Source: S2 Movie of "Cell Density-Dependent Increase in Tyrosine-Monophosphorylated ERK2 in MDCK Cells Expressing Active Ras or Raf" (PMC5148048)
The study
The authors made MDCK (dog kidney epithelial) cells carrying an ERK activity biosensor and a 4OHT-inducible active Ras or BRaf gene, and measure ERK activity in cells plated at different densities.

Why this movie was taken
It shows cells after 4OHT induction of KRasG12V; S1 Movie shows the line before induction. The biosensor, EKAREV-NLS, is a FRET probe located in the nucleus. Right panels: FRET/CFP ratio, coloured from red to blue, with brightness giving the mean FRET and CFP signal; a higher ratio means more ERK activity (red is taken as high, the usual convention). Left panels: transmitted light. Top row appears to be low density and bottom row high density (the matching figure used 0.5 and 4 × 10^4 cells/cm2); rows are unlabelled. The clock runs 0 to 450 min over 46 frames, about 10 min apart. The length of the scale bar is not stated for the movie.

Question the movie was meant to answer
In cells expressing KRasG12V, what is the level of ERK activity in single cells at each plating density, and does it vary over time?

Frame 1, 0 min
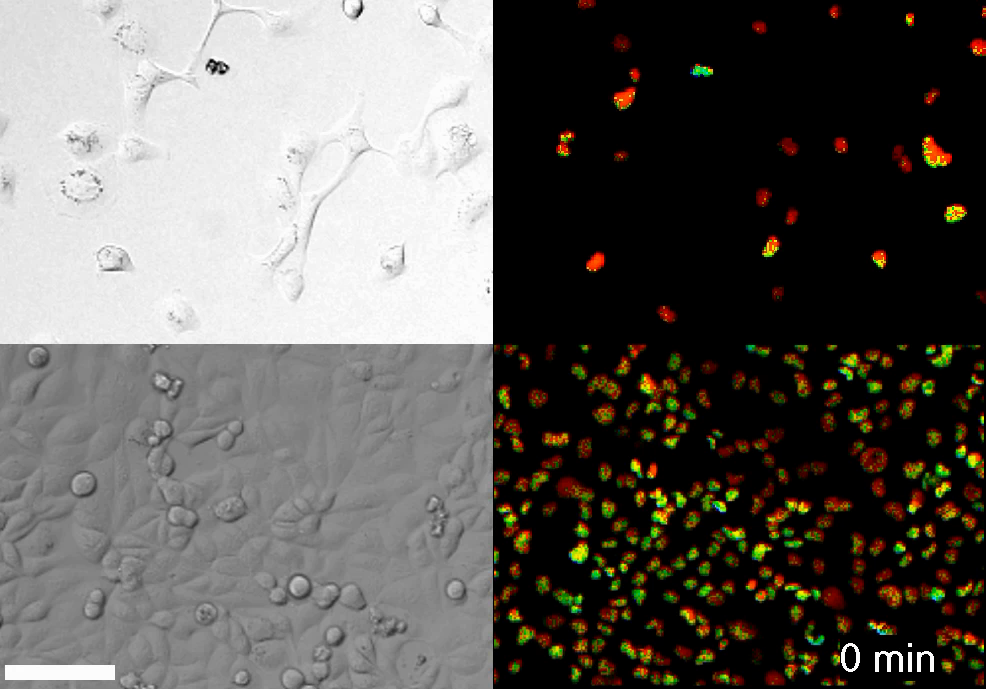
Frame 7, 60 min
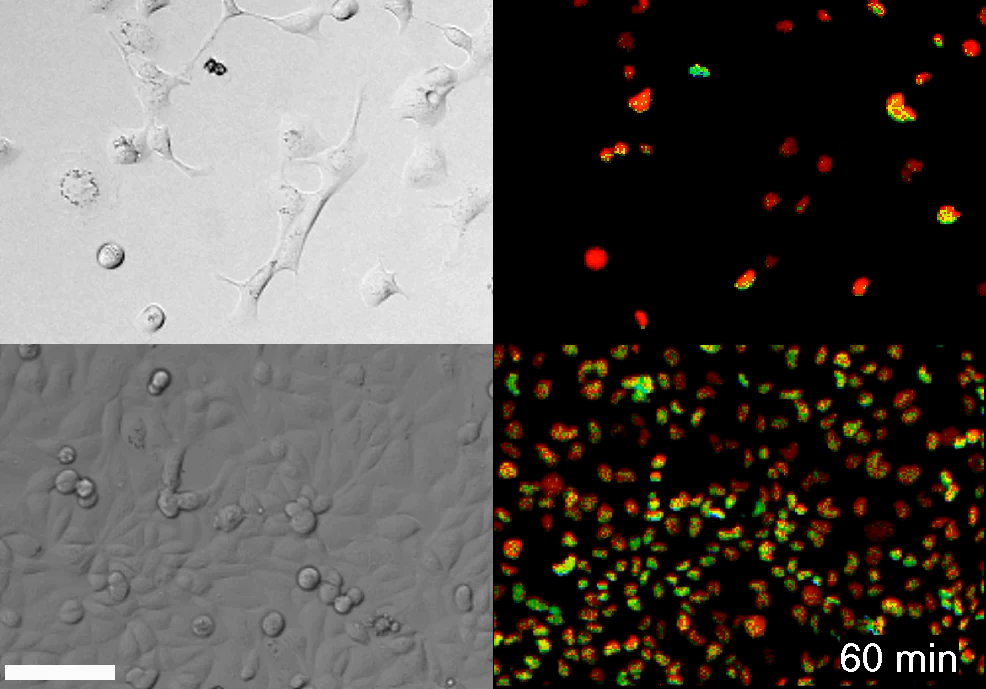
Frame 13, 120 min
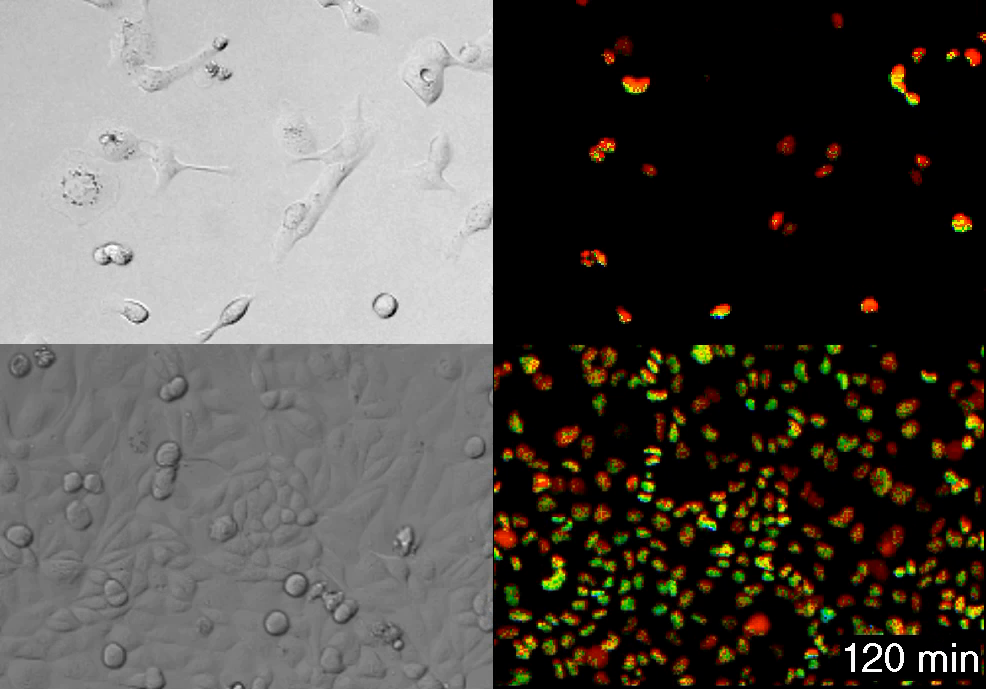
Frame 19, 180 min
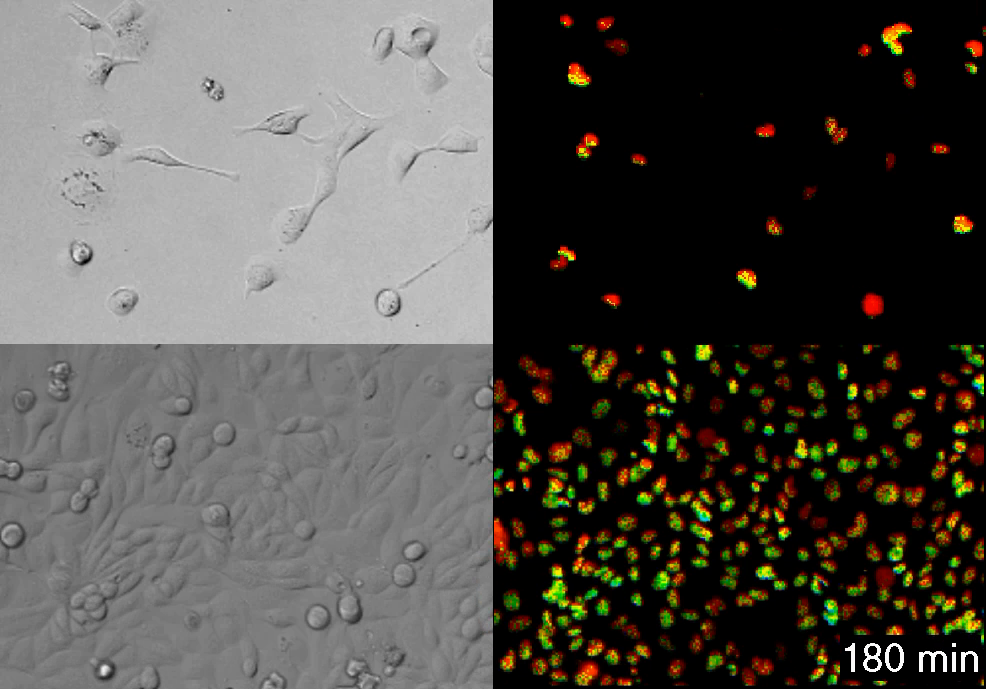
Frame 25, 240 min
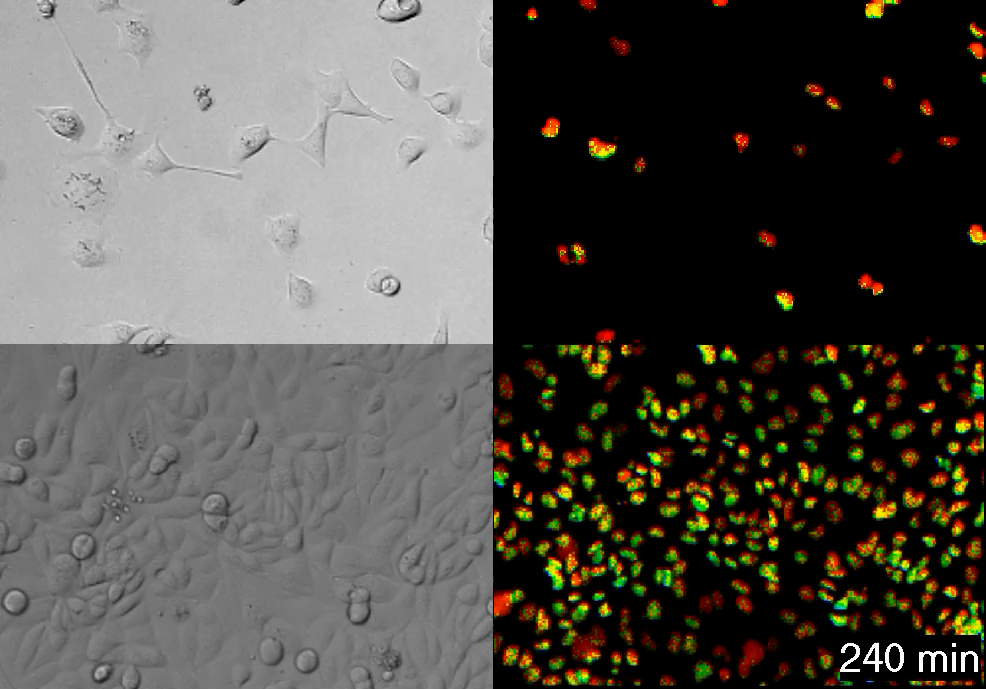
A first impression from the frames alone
With KRasG12V on, crowded cells seem to hold different but steady ERK levels instead of pulsing. Frames show neighbouring crowded nuclei at high or intermediate ratio for hours, with no plain on-off switching. The notes measured within-nucleus fluctuation at about a quarter of the spread between nuclei, whereas crowded nuclei in S1 switch on and off. Active Ras should bypass pulsed receptor input (established). Inference: crowding then acts as a steady gain control downstream of, or parallel to, Ras, for example through phosphatases, Raf availability or cell-specific KRas dose. The persistent individuality of each cell is less expected than the loss of pulses.

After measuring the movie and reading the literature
Crowded KRas cells stop pulsing, drift slowly
In one movie of crowded kidney cells with active KRas, large ERK pulses were found in 8 of 207 tracked cells, against 230 of 245 before induction, and cells kept partly stable but slowly drifting levels, a pattern the paper already plots in its Fig 2C heatmap.

What cannot be settled comes first. This movie has no inactive sensor, MEK inhibitor, per-cell KRas measure or fast sampling, and each condition is one movie. The cause of lasting differences between cells is therefore untested, and loss of pulses cannot be fully separated from culture state.

Before induction, crowded MDCK cells fire: large ERK pulses appear in 230 of 245 tracked cells and spread between neighbours. With KRasG12V on, the same detector finds them in 8 of 207, and neighbours' changes are uncorrelated (0.02 against 0.25). The loss is of large pulses, not of all movement. A lower threshold finds a small excursion in 62 of 207 cells, and scaling each cell to its own variation narrows the contrast to 93 of 207 against 215 of 245. Those small excursions show no upward bias, unlike real pulses in S1.

Each nucleus keeps part of its identity. Early and late levels correlate at 0.46 (n=130), or 0.39 after removing brightness and size, yet only 88 of 130 cells stay in the same half of the population. 'Steady' is wrong as a number: fluctuation is 0.79 of the spread, not a quarter, and no track of 207 meets the quarter mark. These are slowly drifting levels.

The natural reading is that active KRas feeds the cascade continuously while crowding lowers its output. The second half is the authors' conclusion: for KRasG12V, doubly phosphorylated ERK2 falls and the tyrosine-only form rises with density, and calyculin A raises the signal in crowded HRasG12V cells. The movie does not show that crowding sets individual levels: local density hardly predicts a nucleus's level once brightness and size are removed (0.10, p=0.16, n=192). Persistent spread overlaps that before induction, so KRas may have uncovered it. A fixed sensor offset remains a serious rival, since brightness is itself persistent and tracks ratio between cells but not within them.

Fig 2C right already shows 150 such cells as level stripes beside the broken rows of Fig 2B. The text states abolished pulses only for sparse cells and does not discuss lasting differences. It also calls crowded pulses suppressed before induction, which S1 does not support. The nearest outside paper opened, on sustained ERK in oncogene-expressing monolayers, makes the general idea known. What remains new is measurement, not a phenomenon.

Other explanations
1) Fixed sensor offset (expression, background) makes the lasting differences. For: brightness correlates with hue between cells (0.41) but not within (0.02), and brightness is itself persistent (early-late 0.66). Against: early-late correlation survives removal of brightness and area (0.39, 0.26-0.55), and levels drift. Untested: mutant sensor, MEK inhibitor. About 35% as main cause.
2) Pulses compressed rather than lost: a high tonic baseline or the colour scale shrinks them. For: 62 of 207 small excursions; contrast shrinks to 93 of 207 against 215 of 245 when each track is scaled to its own SD. Against: no upward excess over inverted peaks, no neighbour correlation. About 12%.
3) Culture state (density, passage, overcrowding with dying cells, smaller nuclei) rather than KRas. Untested; one movie per condition. About 12%.
4) Pulses faster than 10 min missed. S1 pulses last tens of minutes and are caught at the same interval; faster ones are untested. About 7%.
5) Red clipping hides pulses. Least-clipped tracks (n=144) still give a within/between ratio of 0.92 against 2.88 in S1. About 3%.
6) Cell-specific KRas dose. Not testable; cloning and use of tdTomato-negative cells limit it. About 20% as a major part of individuality.
7) Tracking swaps or misalignment as source of persistence. Shuffling and realignment argue against. About 2%; swaps do inflate the fluctuation.
Estimates overlap because rivals address different parts.

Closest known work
Nearest: PMC5148048 (source, opened): Fig 2B-C plots the same cells, densities and period. Left as new: only numbers (pulse counts, memory, drift) and the weak partial density correlation.
PMC7498266 (Aikin 2020, passages opened): oncogenes give pulsatile or sustained ERK in epithelial monolayers; sustained for BRAF-V600E and MEK2DD, later for KRAS-G12V. Differs: human breast cells, no density comparison of lasting levels in the passages read.
PMC7569415 (Gillies 2020, passages opened): KRAS mutants show moderately raised, constrained baseline ERK with heterogeneity and volatility measures. Differs: fibroblasts, no crowding axis in the passages read.
PMC7395546 (Hiratsuka 2020, passages opened): stable high or low basal ERK and pulsatile states in keratinocytes. Differs: no oncogene in the passages read.
PMC5988836 (Muta 2018, passages opened): sustained and pulse-like ERK modes in intestine. Differs: no KRas or density test in the passages read.

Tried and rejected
Misregistration behind the red and blue rims: shift 0.15 px or less, no effect (ratio units there are arbitrary because the colour range is unknown). Red clipping: least-clipped tracks tested. Large, dim or irregular nuclei: excluded without change. Local density: rho 0.29 raw, 0.10 (p=0.16) after brightness and area. Waves in S2: 0.02 neighbour correlation. Lower pulse threshold: 62 of 207, reported against the claim. AR(1) surrogate: failed its positive control, so discarded. Brightness as sole source of persistence: partial r 0.39. Digitising Fig 2C: figure not in the sandbox. Sparse-cell persistence: only two S2 tracks span early and late, not testable. Searches returned the source and oncogene-dynamics papers.

